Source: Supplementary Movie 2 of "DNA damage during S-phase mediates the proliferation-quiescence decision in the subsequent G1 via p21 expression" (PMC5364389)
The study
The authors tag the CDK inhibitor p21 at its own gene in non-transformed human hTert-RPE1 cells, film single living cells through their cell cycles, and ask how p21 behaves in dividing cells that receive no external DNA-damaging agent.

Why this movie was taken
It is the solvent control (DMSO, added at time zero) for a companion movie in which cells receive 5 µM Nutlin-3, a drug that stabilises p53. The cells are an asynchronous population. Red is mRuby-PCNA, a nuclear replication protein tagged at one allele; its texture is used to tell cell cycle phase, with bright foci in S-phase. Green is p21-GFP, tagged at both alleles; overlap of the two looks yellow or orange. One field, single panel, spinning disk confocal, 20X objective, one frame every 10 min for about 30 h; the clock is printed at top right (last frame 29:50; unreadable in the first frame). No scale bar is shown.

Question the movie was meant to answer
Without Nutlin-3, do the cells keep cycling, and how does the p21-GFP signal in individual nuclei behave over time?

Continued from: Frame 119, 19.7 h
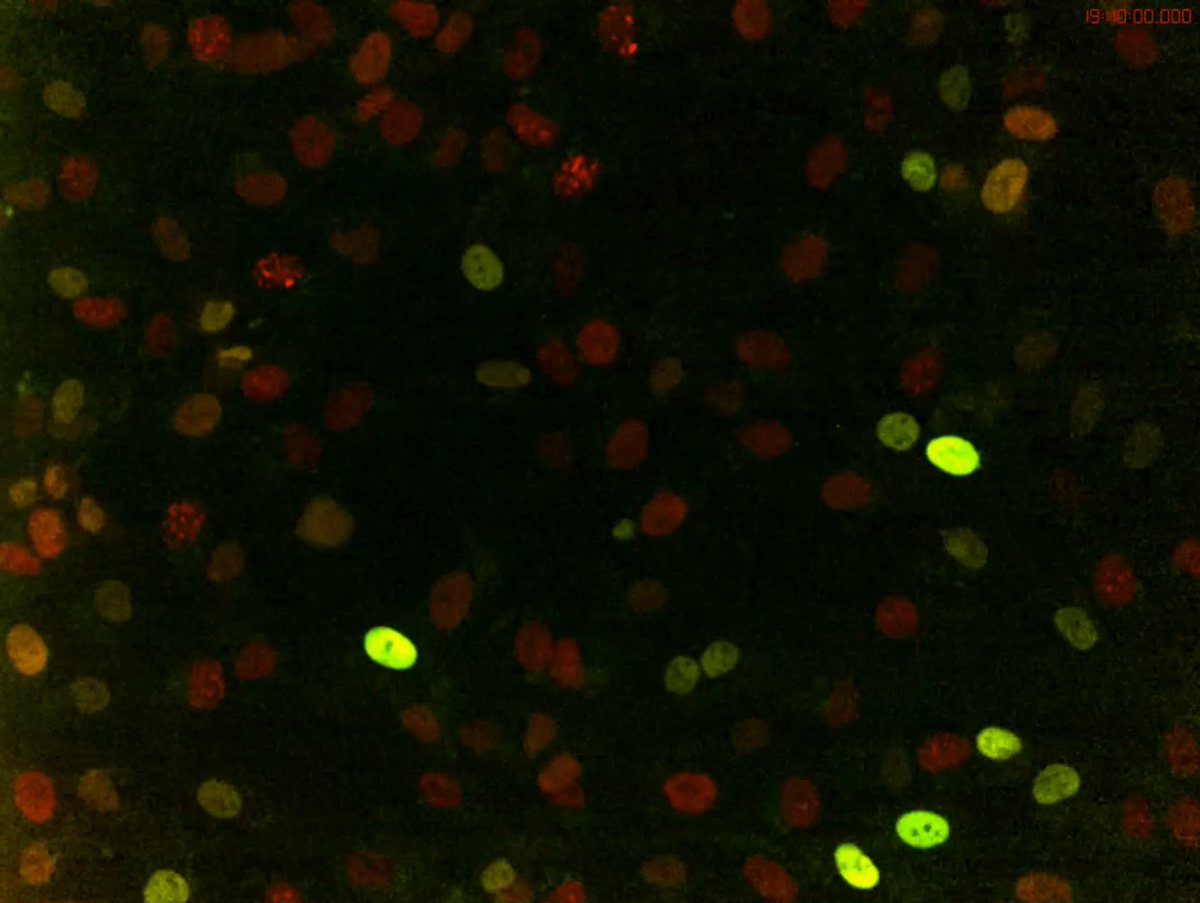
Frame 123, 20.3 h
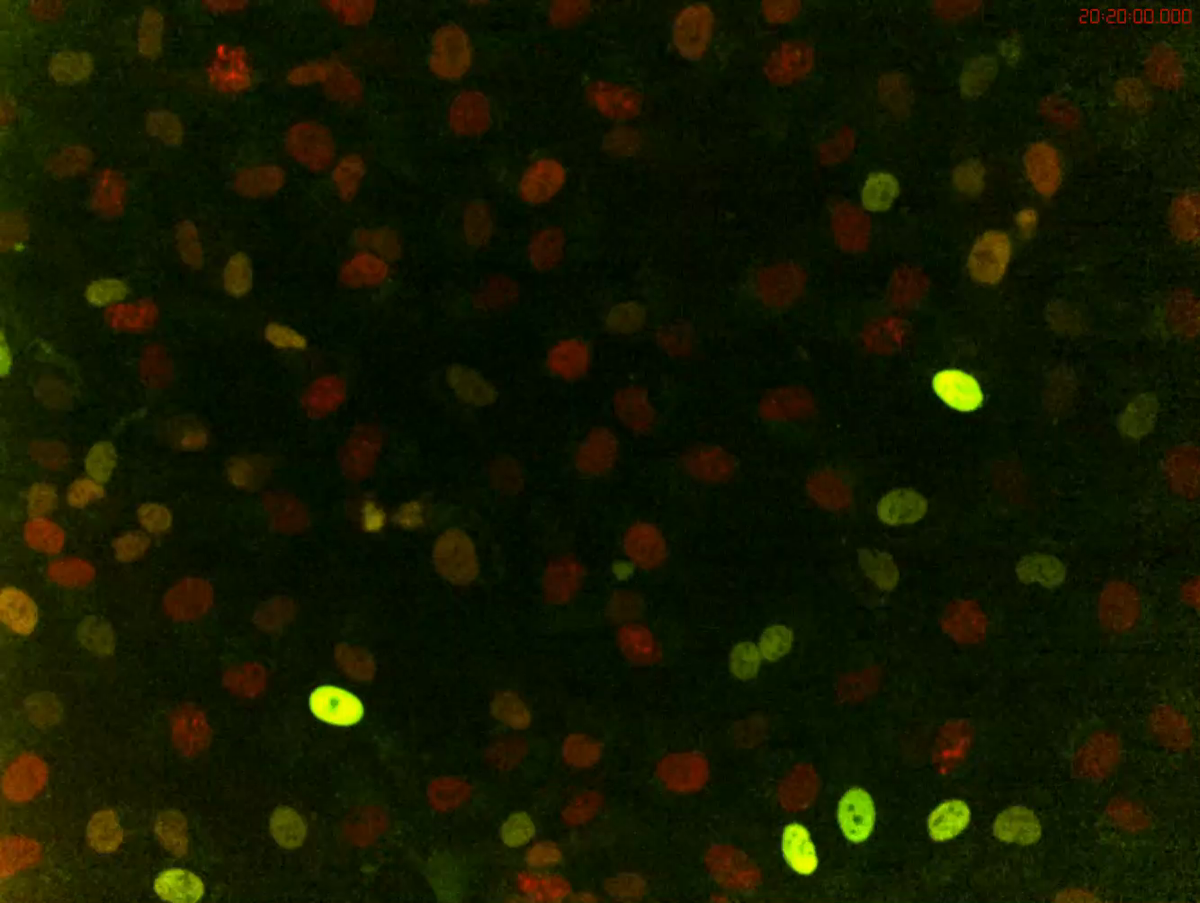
The second moderately p21-positive mother completes mitosis, further evidence that p21 at this level does not block division. Her rounded cell persists at 19.8 h, splits into two bodies by 20.0 h and leaves two small, compact p21-positive nuclei by 20.2 h. As nuclei reform, re-import concentrates inherited p21, so this brightness does not require new synthesis.

A cell that had been among the brightest at about 10 h leaves the p21-high state. Its nucleus above the centre falls from moderate p21 at 19.7 h to background at 20.0 h, while a dimmer PCNA nucleus persists and moves on, then brightens slightly. The cell is still there and in focus, so p21 destruction at S-phase entry is more likely than focal loss.

At the top edge, a nucleus that lost p21 at about 12.8 h sheds its large late-S foci by 20.0 h, so its S-phase took about seven hours without p21. Another loses its foci by 20.3 h. At lower right, a p21-low nucleus builds larger, brighter foci beside a p21-bright neighbour, so p21 is set cell by cell. The remaining brightest cells neither replicate nor divide.

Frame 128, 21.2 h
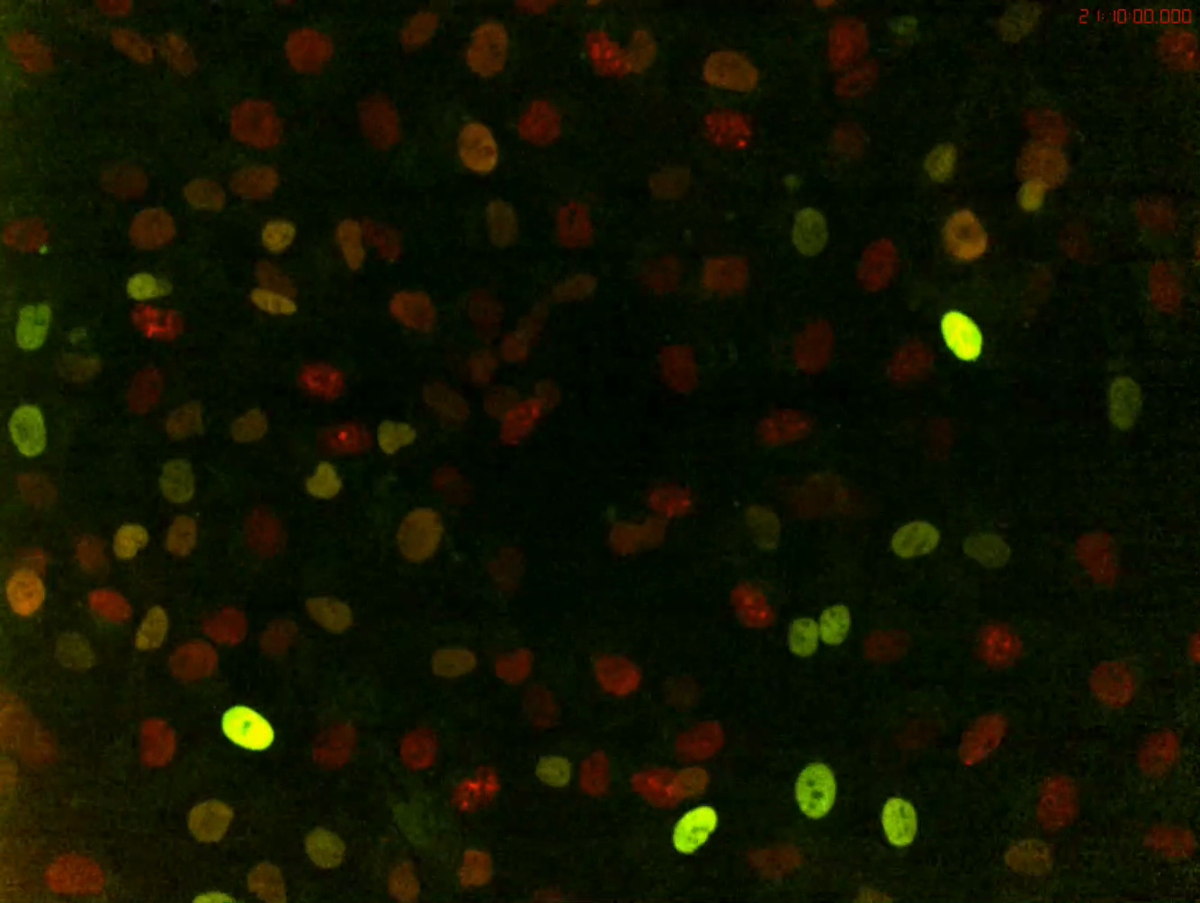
Replicating cells complete S-phase while other p21-low cells enter mitosis, so the population is still cycling freely in DMSO. The late-S nucleus at lower right keeps large, bright PCNA foci until 21.0 h, then is nearly smooth at 21.2 h, so its clamps are unloading as it probably enters G2. Two more nuclei, at upper left and upper right, lose their foci over the same hour. All three stay p21-low.

A moderately p21-positive nucleus at lower right goes the other way through the cycle. Its p21 falls by more than half between 20.8 and 21.2 h while its PCNA nucleus remains, so it is probably entering S-phase. Its brighter neighbours keep p21.

Near the centre, a p21-low cell with smooth PCNA turns diffuse at 20.8 h, indicating envelope breakdown, and is elongated and nearly two-lobed by 21.2 h, probably dividing. A second, to its right, becomes diffuse at 21.2 h.

The newborn pair left of centre separates and expands, and both nuclei keep p21. The closely apposed sisters also stay p21-positive without foci, consistent with a shared, prolonged G1. The two brightest cells still neither replicate nor divide.

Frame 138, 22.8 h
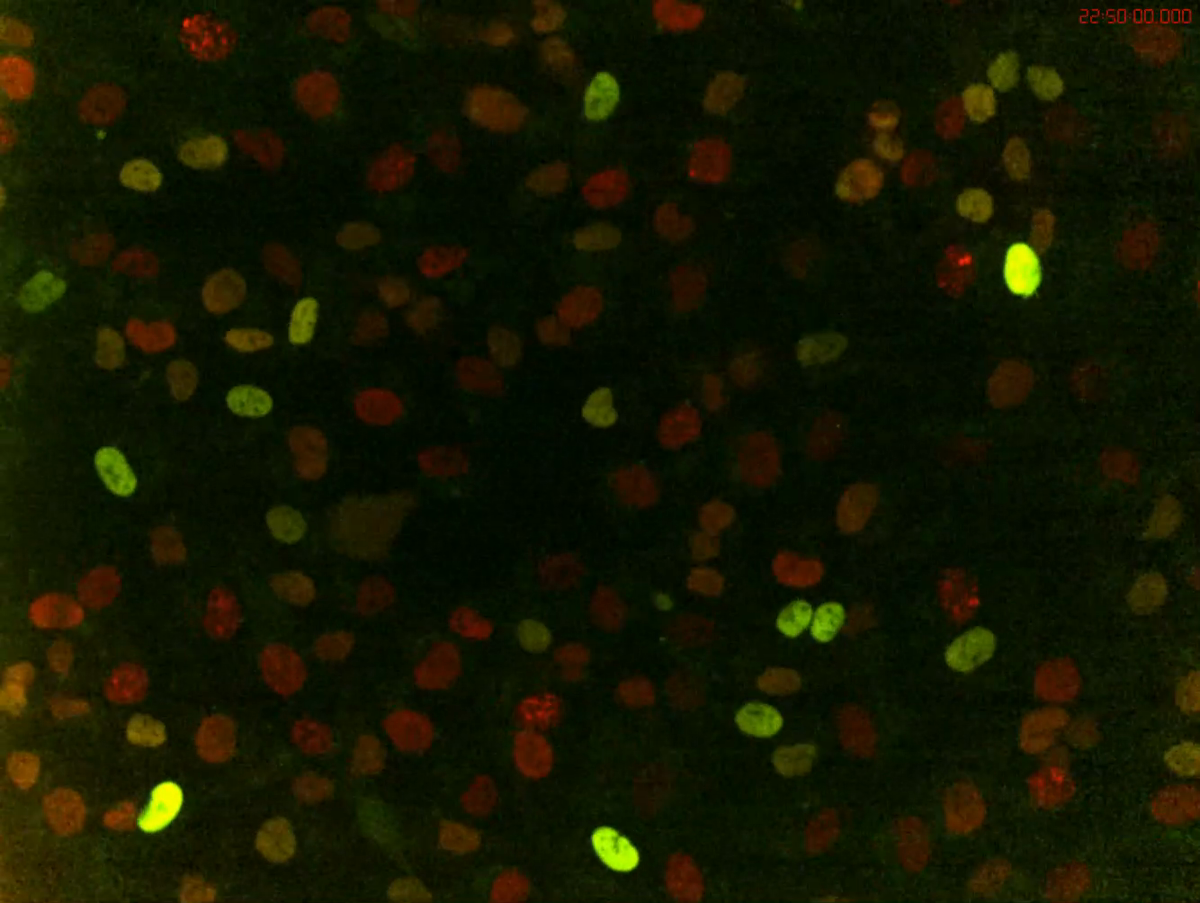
P21 is destroyed in cells starting S-phase and carried through mitosis by cells leaving G2. A strongly p21-positive nucleus near the bottom loses nearly all its p21 from 21.3 to 22.2 h, halving about every 20 min, and leaves a smooth PCNA nucleus in place. The moderately positive nucleus at lower right has also reached background by 21.3 h. Both probably enter S-phase; focal drift would not leave PCNA behind.

A p21-positive cell at upper right, probably in G2, breaks down its envelope by 21.5 h and leaves two small p21-positive nuclei by 22.0 h. Nearby, the nucleus that ended S-phase at 20.0 h regains modest p21, breaks down its envelope by 22.2 h and leaves two nuclei by 22.5 h. Modest p21 in such mothers is thus remade in G2. Left of centre, a large, faintly positive nucleus dissolves into whole-cell signal by 22.5 h and has not divided by 22.8 h.

At upper left, the nucleus that lost bright p21 at 16.8 h now carries bright PCNA foci, still without p21, confirming replication. Another p21-low cell replicates beside one of the brightest cells. The brightest three neither replicate nor divide.

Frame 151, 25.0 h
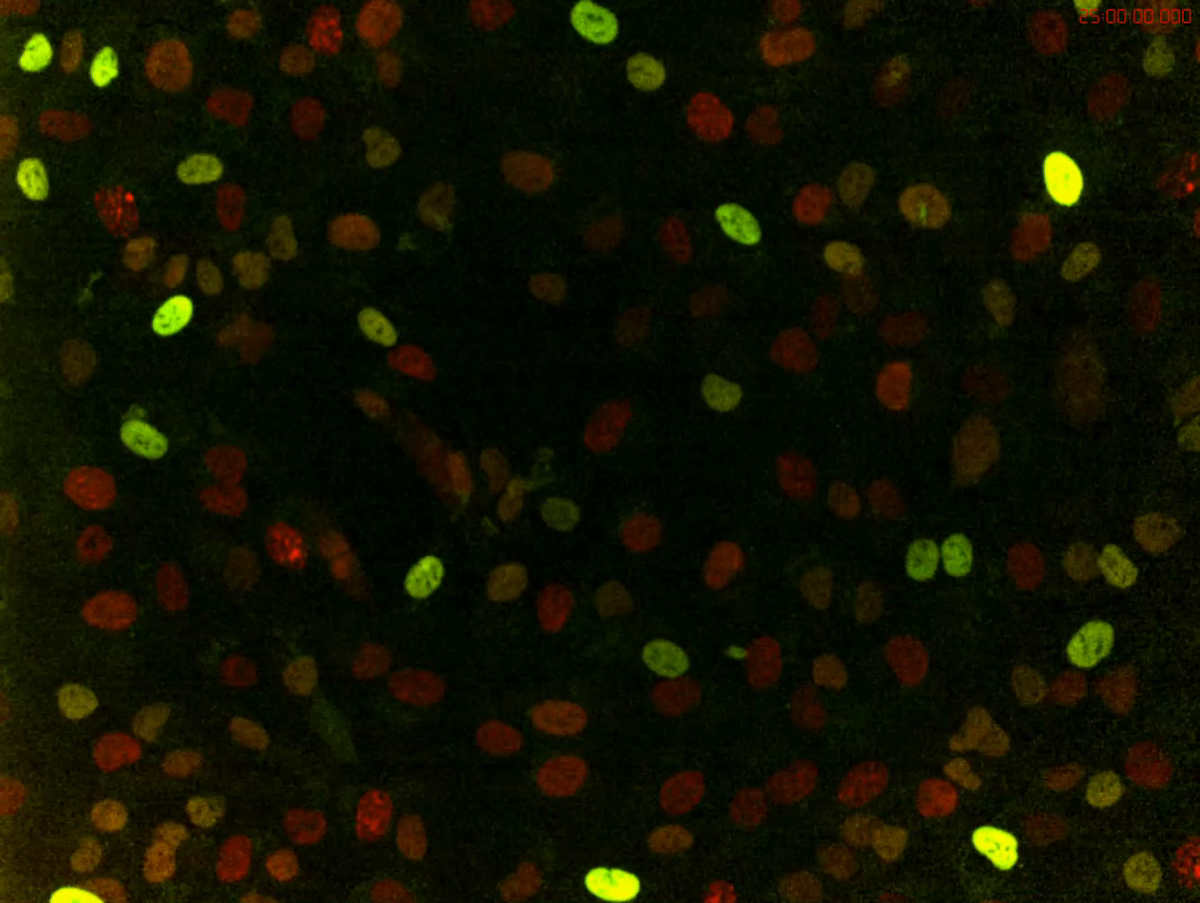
The population keeps cycling while p21 builds in some cells and is destroyed in others. Near the upper left edge, a p21-positive cell turns diffuse by 24.0 h and leaves two compact, intensely p21-bright nuclei by 24.3 h. Re-import explains much of that brightness, though early G1 synthesis may add to it. Two interphase nuclei at left also brighten from 22.8 to 25.0 h without foci, as does a daughter of the very large cell at right, so their p21 synthesis outpaces destruction.

At lower left, a moderately p21-positive nucleus declines slowly and then loses the rest within one frame interval by 23.8 h, while its PCNA stays nearly constant: the expected change at S-phase entry. The upper-left nucleus emptied at 16.8 h loses its PCNA foci by 23.2 h and then slowly regains p21, so it has passed from S-phase into G2.

A p21-low nucleus right of centre forms foci by 23.5 h, keeps a few large ones at 24.7 h and is smooth by 25.0 h. Two faintly p21-positive cells at right break down their envelopes by 24.7 and 25.0 h. The apposed sisters stay p21-positive and undivided about 13 h after their probable birth.

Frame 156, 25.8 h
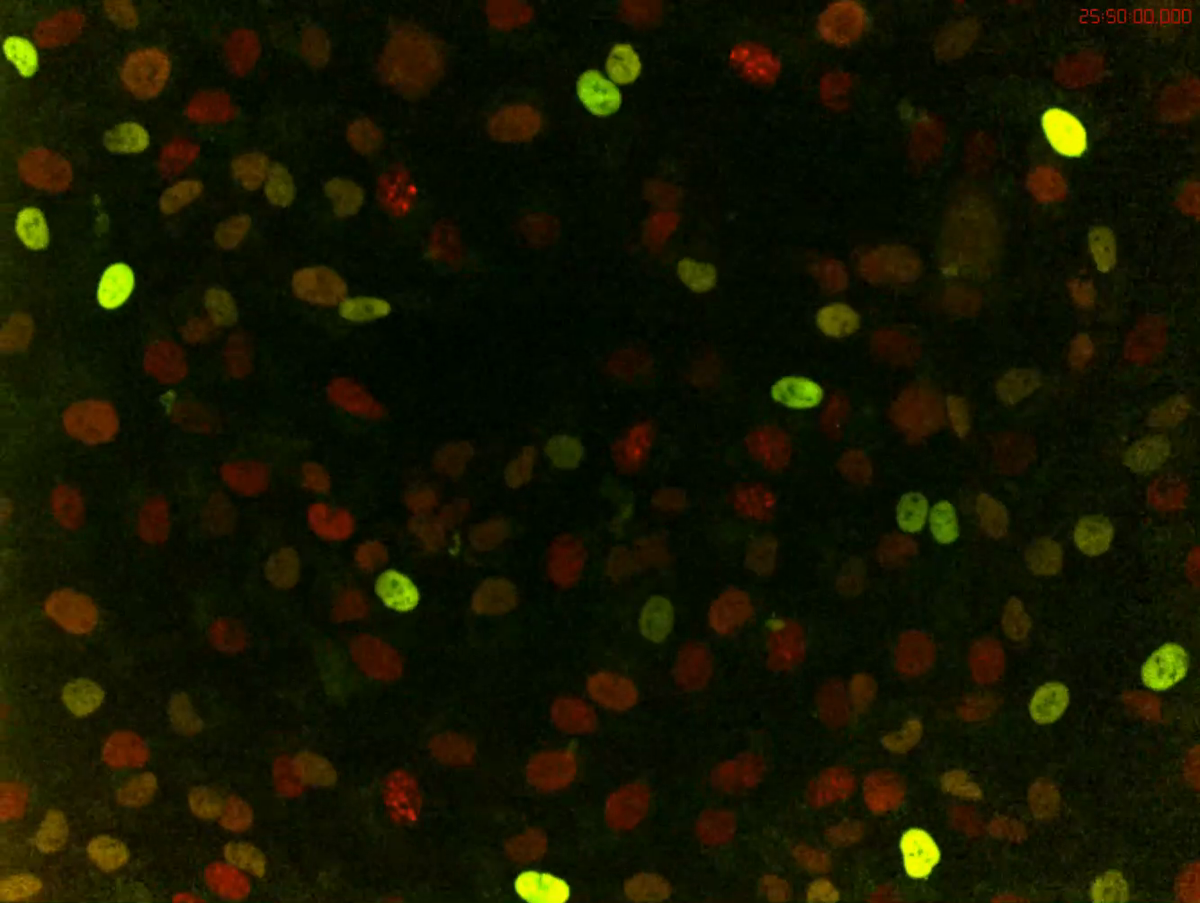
The population is still cycling, with cells at every stage. At left, a strongly p21-positive nucleus keeps its signal through 25.7 h and has lost it at 25.8 h, yet a dim PCNA nucleus of similar size and outline lies at the same place. The cell has not divided or ruptured. Abrupt p21 destruction at S-phase entry is the best explanation, as in earlier cells that lost p21 this way and later showed replication foci; here no foci are visible yet.

Near the top, a p21-low nucleus gains bright PCNA foci by 25.8 h. This is the cell that lost p21 at 20.0 h after many hours in the p21-high state, so such cells can return to replication. Elsewhere at left, one p21-low nucleus loses its foci by 25.5 h and a second by 25.7 h, consistent with entry into G2.

Three cells with smooth PCNA become diffuse, showing envelope breakdown, one by 25.7 h and two by 25.8 h. One, at upper right, was moderately p21-positive, again compatible with mitotic entry. The brightest cells and the apposed sisters stay p21-positive and undivided. Two p21-positive cells touching near the top were already separate, so they only migrated together.

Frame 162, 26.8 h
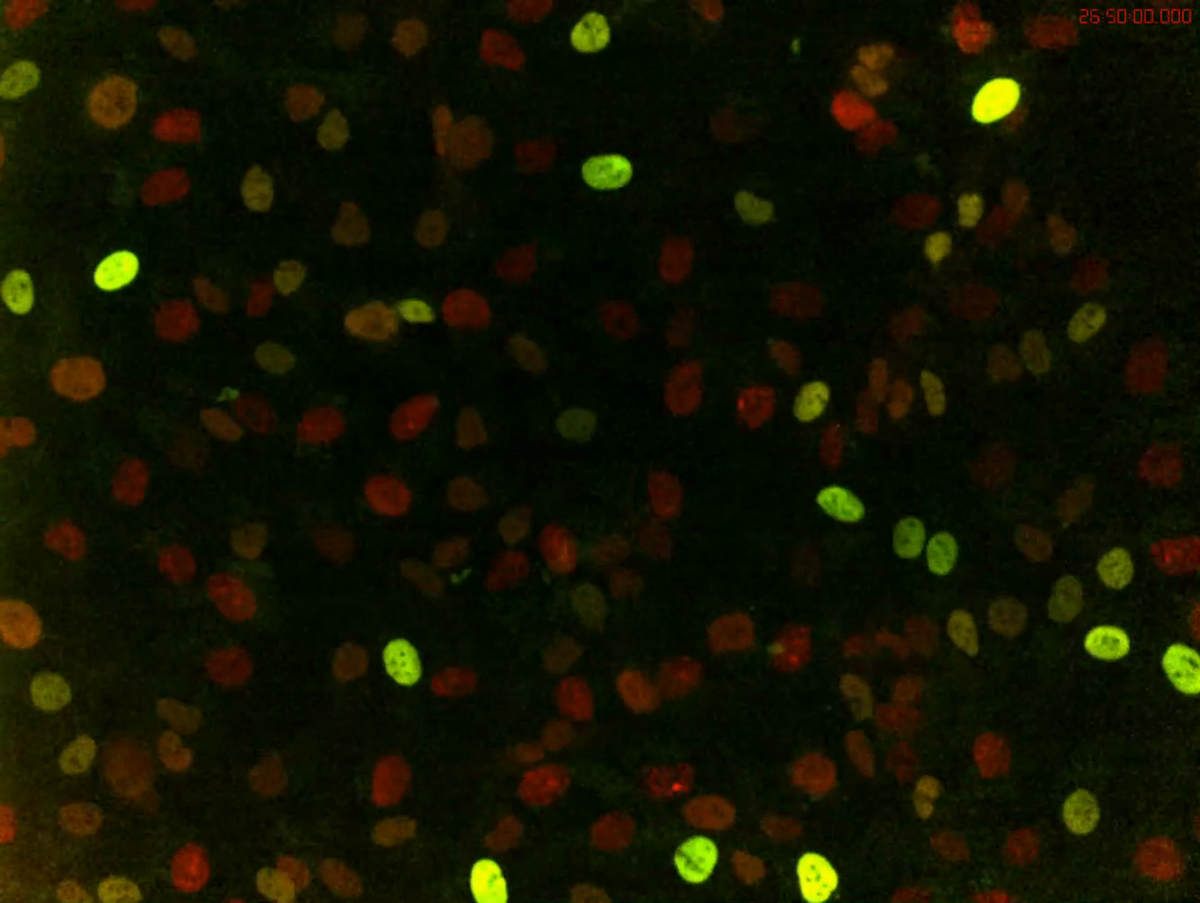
Moderate p21 again passes through a complete division. The p21-positive cell at upper right that had lost its envelope rounds by 26.2 h, splits by 26.3 h and leaves two compact p21-positive nuclei by 26.5 h, about 40 minutes after breakdown. Both daughters then keep p21 as they move apart, and re-import explains their brightness without new synthesis. Below them, a p21-low mother yields two p21-low nuclei by 26.0–26.2 h, so each lineage starts G1 with p21 resembling its mother's. Another faintly p21-positive cell near the top edge turns diffuse by 26.2 h and is probably the source of two small nuclei there at 26.8 h.

The once p21-bright cell near the top finishes replicating: its PCNA foci are gone by 26.7 h, about six and a half hours after its p21 disappeared, so p21 stayed absent throughout S-phase. A p21-low nucleus near the centre narrows to a single large spot, then smooths by 26.8 h, consistent with G2 entry.

The brightest cells and the apposed sisters still neither replicate nor divide. The new p21-bright cell at the bottom migrated in, so it does not show induction.

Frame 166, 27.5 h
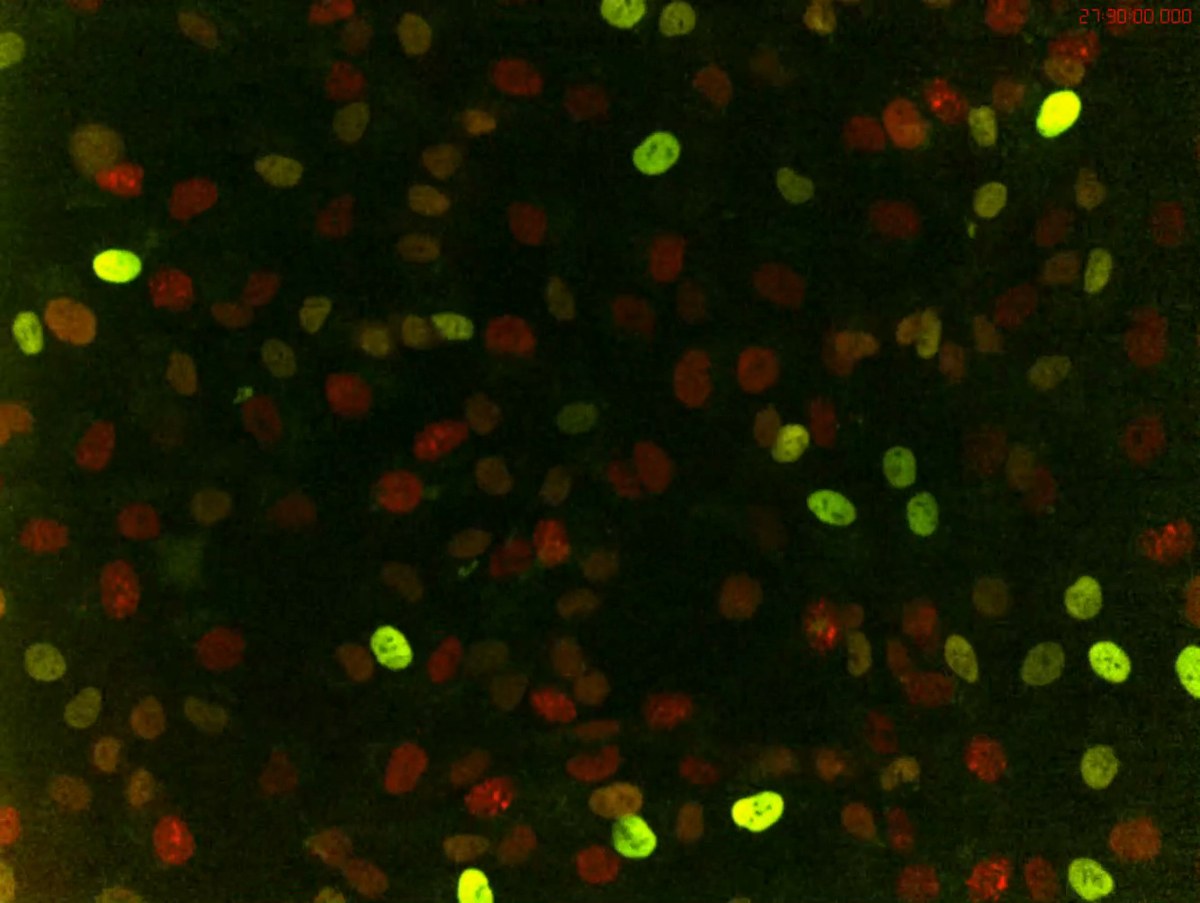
Cells still finish S-phase and divide freely in DMSO, and a cell that was once strongly p21-positive now enters mitosis. The large, faintly p21-positive cell at upper left loses its envelope by 27.3 h. It is the cell whose bright p21 vanished at 16.8 h; it replicated, lost its foci by 23.2 h and regained modest p21 during about four hours of G2. High p21 in G1 therefore delayed this cell without arresting it permanently.

The S/G2 transition can be abrupt. Just right of centre, one p21-low nucleus carries large, bright PCNA foci through 27.3 h and is smooth at 27.5 h, so its last replication sites lose their clamps within about one frame interval. A nucleus near the bottom gains brighter foci, probably approaching late S-phase. Neither gains p21.

Left of centre, a modestly p21-positive mother turns diffuse at 27.0 h and leaves two small nuclei by 27.5 h, richer in p21 relative to PCNA, so early G1 synthesis may add to re-import. A p21-low cell near the bottom also breaks down its envelope at 27.0 h. The apposed sisters move apart, making one binucleate cell unlikely; they and the brightest cells keep p21.

